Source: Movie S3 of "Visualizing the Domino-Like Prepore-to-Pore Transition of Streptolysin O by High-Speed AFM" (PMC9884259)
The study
The author uses high-speed AFM to film streptolysin O (SLO), a pore-forming toxin of Streptococcus pyogenes, on an artificial membrane. SLO subunits join into arc- or ring-shaped oligomers, which can be in a higher (prepore, 10–12 nm) or lower (pore, 6–8 nm) state. The study asks how these assemblies behave and how their subunits work together.

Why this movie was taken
It belongs to the experiments in which SLO (0.8 µM, apparently wild type; the caption says only SLO) was put on a supported bilayer of DOPC and cholesterol (4:6) on mica, and unattached SLO was washed away after about 3 min, before imaging. There are no cells and no fluorescent markers: the image is surface topography, with brighter meaning higher. Single panel, 200 × 200 nm, 100 × 100 pixels, 300 ms per frame; printed clock 0 to 15.9 s. Scale bar 40 nm. The paper does not identify the large bright areas at the edges.

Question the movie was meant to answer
What, if anything, do SLO oligomers on the membrane do over time once free SLO has been removed?

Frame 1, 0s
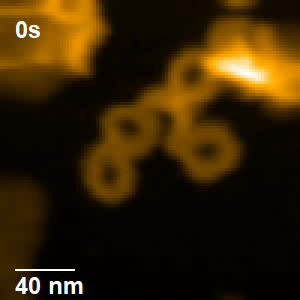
Streptolysin O is a cholesterol-dependent cytolysin. From other work on this family, monomers bind membrane cholesterol through their C-terminal domain and join side by side into arcs or rings standing tall as prepores. The subunits then collapse by several nanometres as each one refolds helical segments into β-hairpins, which together line a large pore. Incomplete arcs can also insert, probably with lipid closing the open side.

Here the toxin sits on a cholesterol-rich bilayer, with no cell to repair damage and unattached toxin washed away. Any change should therefore come mainly from subunits already bound: arcs could close, merge, move, sink or lose subunits.

Assembly is already well advanced. Four ring-like oligomers, each roughly 35–40 nm across with a low centre, touch one another in a branched cluster. Between two of them an arched ridge encloses a small low area and stays open on one side, so it is probably an incomplete arc wedged among the rings. The arch and its junction stand somewhat higher than the outlying rings, which could mean a prepore beside inserted pores, but without a height scale, and with crowding and tip broadening, I cannot assign states. The low centres alone do not prove that lipid has been cleared. The tall material at the edges may be aggregated toxin, but it is unidentified.

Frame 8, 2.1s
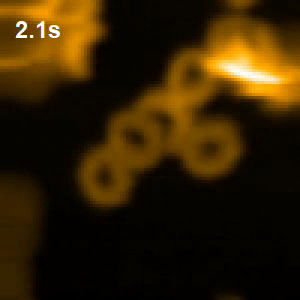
One complete oligomer slides as a unit and plugs the mouth of the neighbouring arc. The ring between the arch and the outermost ring shifts by roughly 8 nm within the first 0.3 s, then holds its new position. It already touched one leg of the arc; now its wall also meets the other leg, the one that carries the side-branch ring. The formerly open low area becomes a small crescent-shaped pocket bounded by arc and ring. The arc has not grown closed; its neighbour has moved into the gap.

The ring keeps its size and hole and shows no clear drop in height, so this looks like lateral movement rather than subunit gain or prepore-to-pore collapse. Its subunits evidently hold together more firmly than the ring is held in place. Thermal motion in the fluid bilayer probably drove the step, with crowding or weak contacts then confining it, though a push from the tip is possible. Contact alone does not show that the two assemblies have bonded. The outermost ring only wobbles, and the others stay nearly fixed.

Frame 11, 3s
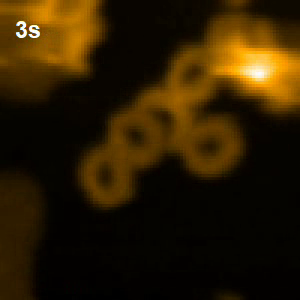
The docked assembly holds together, with no clear sign of subunit gain, loss or a change of state. The ring that jumped about 8 nm early on still plugs the arc's mouth, touching both legs, and the crescent pocket between ring and arc remains a low area. A freely diffusing ring would probably have wandered further by now, so something confines it: weak protein contacts, crowding by its neighbours, or drag from the bilayer and the mica beneath. Persistence alone cannot tell these apart, nor show that arc and ring have fused.

The outermost ring varies slightly in outline but stays closed, which fits wobble or slight flexing better than remodelling. No wall drops selectively as a prepore-to-pore collapse would require. Only the tall material beside the ring at the far end of the cluster changes noticeably, its peak flickering and then becoming more compact; this may be loosely held material shifting or unstable tip tracking, and the neighbouring ring does not visibly respond.

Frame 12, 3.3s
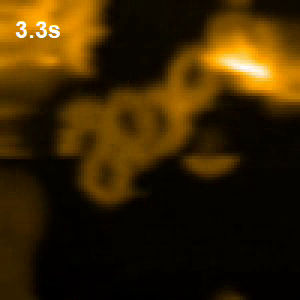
The cluster rearranges abruptly, probably because whole oligomers move sideways in the bilayer. The frame catches this partway: lines below one level match the previous frame, so the tip probably scanned upward and recorded old positions below and new ones above. At that level the ring on the side branch is cut off, leaving only a faint trace where its upper half stood. A partly ring-like assembly with a low centre appears beside the outermost ring, at similar height. The ring docked against the arc shifts about 10 nm, and the arc's pocket narrows.

The side ring's loss is too deep for a prepore-to-pore drop; it was displaced or detached. The newcomer could be that ring, the outermost ring imaged twice as it jumped, or toxin from the neighbouring tall material. Assembly from free monomers is unlikely after washing. Material near the edge changes at the same level, suggesting one shared disturbance, possibly a tip push. The docked assembly's earlier stability was therefore only temporary.

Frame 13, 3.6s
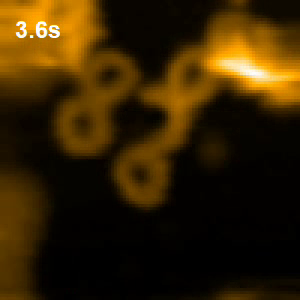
The cluster comes apart at one of its contacts, and the pieces survive intact. The ring docked in the arc's mouth has left, leaving the arc wide open toward bare membrane, with one leg free. That docking was therefore a reversible contact, not fusion. Neither bound toxin nor residual monomers have closed the arc.

Four closed rings and one arc are again visible, as at the start, so the side-branch ring probably relocated rather than being lost. Two rings now sit together apart from the arc, spaced and oriented much like the earlier docked and outermost rings; that pair may have moved some 35-45 nm together since 3.0 s. A ring now sits at the end of the arc's other leg, which curves toward it. The side ring already touched that leg, so it probably swung about 50 nm still attached there. The outermost ring moving there instead is also possible, because 0.3 s frames miss the paths.

The ring beside the tall material stays put with the arc, probably pinned there. Heights change little, so this is lateral mobility, thermal or tip-assisted, without evident prepore-to-pore collapse. A faint low bump remains at the side ring's former site; its identity is unclear.

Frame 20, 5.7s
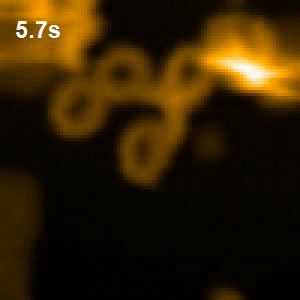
The ring on the arc's leg briefly opens, and then the oligomers regroup in one quick step. At 3.9 s its wall has a gap on the side facing the arc's mouth; the ring widens, its lumen reads as low as bare membrane, and it looks like a hook running on from the leg. The other walls also read somewhat lower in that scan, so stronger tip contact may have helped, and motion during the scan could exaggerate the gap. No other ring opens. By 4.2 s the ring is closed again, so the break was reversible. Such ring opening has been filmed in prepores of perforin-2, a related pore-former (PMC9418332).

Between 3.9 and 4.2 s the detached pair also swings back, and its nearer ring moves about 11 nm to rejoin the arc's free leg. The two rings stay about 32-37 nm apart while the pair pivots by 20-25°, which supports the idea that they travel together, linked loosely enough to hinge. In the same step the reclosed ring moves inward by about 20 nm, then backs off several nanometres and stays lying against the leg, looking more oval. Simultaneous motion suggests mechanical coupling or a shared tip push.

The arc's pocket stays open, no wall shows a lasting prepore-to-pore drop, and the low bump stays separate.

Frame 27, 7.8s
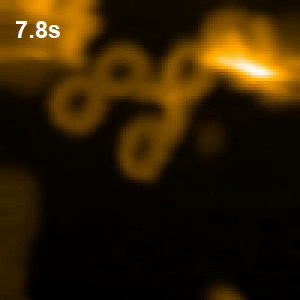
The regrouped oligomers hold their new arrangement for these 2.1 s, without visible subunit gain or loss, closure of the arc, or a wall dropping from prepore to pore height. The whole scene, including the low bump and the edge material, creeps by about 2-4 nm in the same direction, so this is mostly drift of the sample rather than toxin moving.

The assemblies therefore alternate between pauses of seconds and jumps completed within a frame or two. That pattern suits rings caught by weak contacts, crowding or substrate drag better than free diffusion. Repeated scanning without displacement also makes routine tip drag an unlikely sole cause of the jumps, although an occasional stronger push remains possible.

The ring beside the arc's leg stays oval, so its shape is not just brief flexing; lasting contact or merging of the two walls in the image could explain it. The tall material's peak keeps flickering, yet the adjoining ring does not follow.

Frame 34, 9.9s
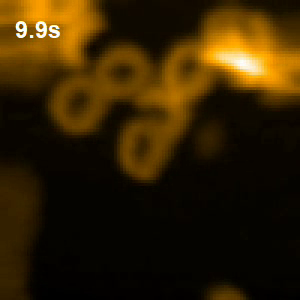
The arc's free leg bends toward the oval ring, narrowing the mouth between them, while the rings stay trapped. Between 7.8 and 8.4 s the leg shifts by about 3-4 nm: its tip stands apart from the docked ring, and its ridge lies about 20 nm from the oval ring's nearest wall instead of about 24 nm. The new position holds through 9.9 s, so this is a lasting small rearrangement rather than a flicker.

The pocket between them now reads much higher than before, probably because the tip no longer reaches its floor. It still opens toward bare membrane, so the arc has not closed, and nothing visibly adds subunits. The shift shows that an arc held at one end keeps a flexible or hinged free end, which could bring that end within reach of another oligomer's edge. Thermal bending, a weak attraction to the oval ring and a tip push all remain possible.

Four closed rings keep their sizes and positions to within small jitter, so their pause has lasted more than 5 s, and no wall drops from prepore toward pore height. The low bump stays separate and neither grows nor joins the arc. The peak of the tall material changes shape while the adjoining ring stays still.

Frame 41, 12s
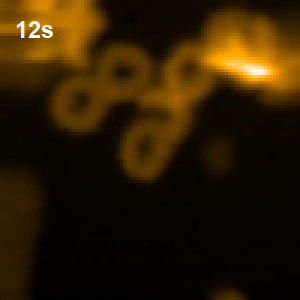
The large oligomers stay trapped, but the low bump beside the arc now moves independently. It slips about 9-10 nm away from the arc's leg in several small steps between 9.9 and 10.8 s, then lingers and ends roughly 11 nm from its starting place, while the rings shift by only about 2 nm. Sample drift cannot explain that difference, and a fixed defect in the mica is unlikely.

This supports the idea that the bump is a mobile bound particle, possibly a small SLO oligomer, although its low, blurred profile shows no subunits and a lipid aggregate cannot be excluded. Fewer neighbours and less drag could let it diffuse where the crowded rings cannot; a tip push remains possible. It moves away from the arc rather than adding to it, so proximity alone has not produced growth.

The four rings remain closed, and the arc's leg stays bent toward the oval ring without sealing the narrowed pocket. No wall drops selectively. The tall material's flickering peak again leaves the adjoining ring unmoved.

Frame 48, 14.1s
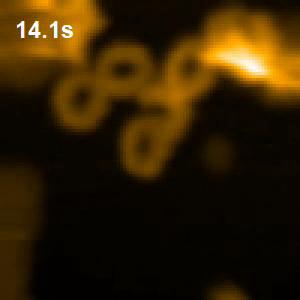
The large oligomers stay trapped, so this pause has now lasted almost 10 s. Four closed rings and the open arc keep their places relative to one another, apart from a shared creep of about 2 nm that is probably sample drift. No wall drops selectively toward pore height, and the arc gains no lasting closure. The ring docked on its free leg alternates between rounder and flatter outlines, which could be slight flexing or scan distortion.

The low particle beside the arc jitters by several nanometres but ends near where it began. A small protein moving freely in a fluid bilayer would normally travel much farther in 2 s, so this isolated particle is also held back. That weakens the earlier suggestion that fewer neighbours let it diffuse; drag or intermittent pinning by the bilayer and mica probably contributes, though crowding may still restrain the rings. The tall material's fluctuating peak leaves the adjoining ring in place.

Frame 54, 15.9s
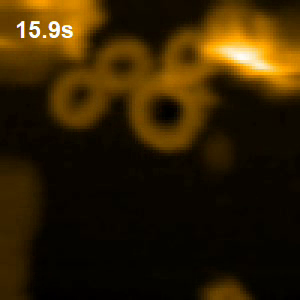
The arc and the oval ring beside it reorganise into one larger closed ring, the first lasting change in oligomer architecture here. They hold until 15.0 s; the next scan catches the switch, with the old ring's lower end still recorded below, streaked lines between, and the new assembly above. By 15.6 s the ring is complete, about 50 nm across, and it persists at 15.9 s.

Since free toxin was washed away and the low particle stays separate, subunits from both assemblies were probably pooled: the oval ring opened at a weak joint and its ends joined the arc. That ring's brief opening at 3.9 s makes this plausible. The new footprint is some 10-15% smaller than the old pair's, so no added toxin is needed. A short spur remains, perhaps leftover arc. Partial overlap cannot be excluded, nor can a tip push as trigger.

In related suilysin, arcs already in the pore state did not merge into rings even when interlocked (PMC4381977). By analogy, the joining parts may not have been inserted yet, but heights here cannot confirm it. The large lumen reads at least as low as the bare membrane, suggesting cleared lipid, but a wide hole also admits the tip better, so pore insertion is unproven. The three smaller rings survive.

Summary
Streptolysin O binds membrane cholesterol, and its subunits join side by side into arcs or rings. From other work, these stand as prepores before collapsing and inserting as pores. Here assembly was advanced at 0 s, with four closed rings clustered around one open arc. Whole oligomers then moved sideways. One ring plugged the arc's mouth within 0.3 s, the cluster rearranged at 3.3–3.6 s, and it regrouped at 3.9–4.2 s. Contacts between oligomers broke and re-formed while the rings survived, so cohesion within a ring usually exceeds the grip between rings. The exception came at 3.9 s, when the ring on the arc's leg opened for one scan and closed again. The large oligomers then stayed trapped for over 10 s, probably by weak contacts, crowding or substrate drag, but at 7.8–8.4 s the arc's free leg bent toward that now oval ring and stayed there. After 15.0 s the arc and the oval ring were replaced by one ring about 50 nm across, complete by 15.6 s, probably by pooling their subunits. Three smaller rings remained. I saw no clear prepore-to-pore drop, and an occasional tip push could have helped any of the jumps.

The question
The movie answers this partly. Without free toxin, bound oligomers remain dynamic: they shift, separate, redock, open, bend and can reorganise. Lateral movement is clear from 0 to 4.2 s, and confinement of the rings from about 4.5 to 15 s. Comparing 15.0 with 15.9 s shows an arc and a smaller ring giving way to a larger ring, with no visible added particle. Fusion is therefore the best reading, but the scan caught the intermediate only in part, and partial overlap or a leftover fragment (the spur) is possible. The movie does not show when subunits insert, whether they act together, or how often fusion occurs, since this is one event without a height scale.

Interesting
First, the ring that later merged had already opened once, about 11 s earlier, and the arc's free leg moved nearer to it about 7 s before the merger. A weak joint plus a flexible arc end would explain how the two were joined, though the order does not prove cause. Confidence is moderate that the ring opened, since the gap was seen in one scan only and all walls read lower then, and low that it led to the merger. Related perforin-2 prepores also open repeatedly (PMC9418332). Faster scanning, contour measurements over many events, and disulfide-locked subunit interfaces could test this.

Second, fusion bears on the state of the toxin. Suilysin arcs in the pore state did not merge even when interlocked, and its prepores are highly mobile (PMC4381977), so moving and merging oligomers here may not have been inserted. The large ring's lumen, like that of the opened ring at 3.9 s, reads as deep as the bare membrane, whereas closed small rings read shallower. Cleared lipid or easier tip access could explain this, so confidence is low. Calibrated height profiles, sharper tips, a prepore-locked mutant, and single-channel recording would help.

Third, two rings travelled as a hinged pair, staying about 32–37 nm apart, although which rings they were is uncertain between frames. Weak ring-to-ring contacts could bring oligomers together for later fusion. Confidence is moderate for coupling and low for this role. Varying scan force, direction and ionic strength would separate protein attraction from tip effects.

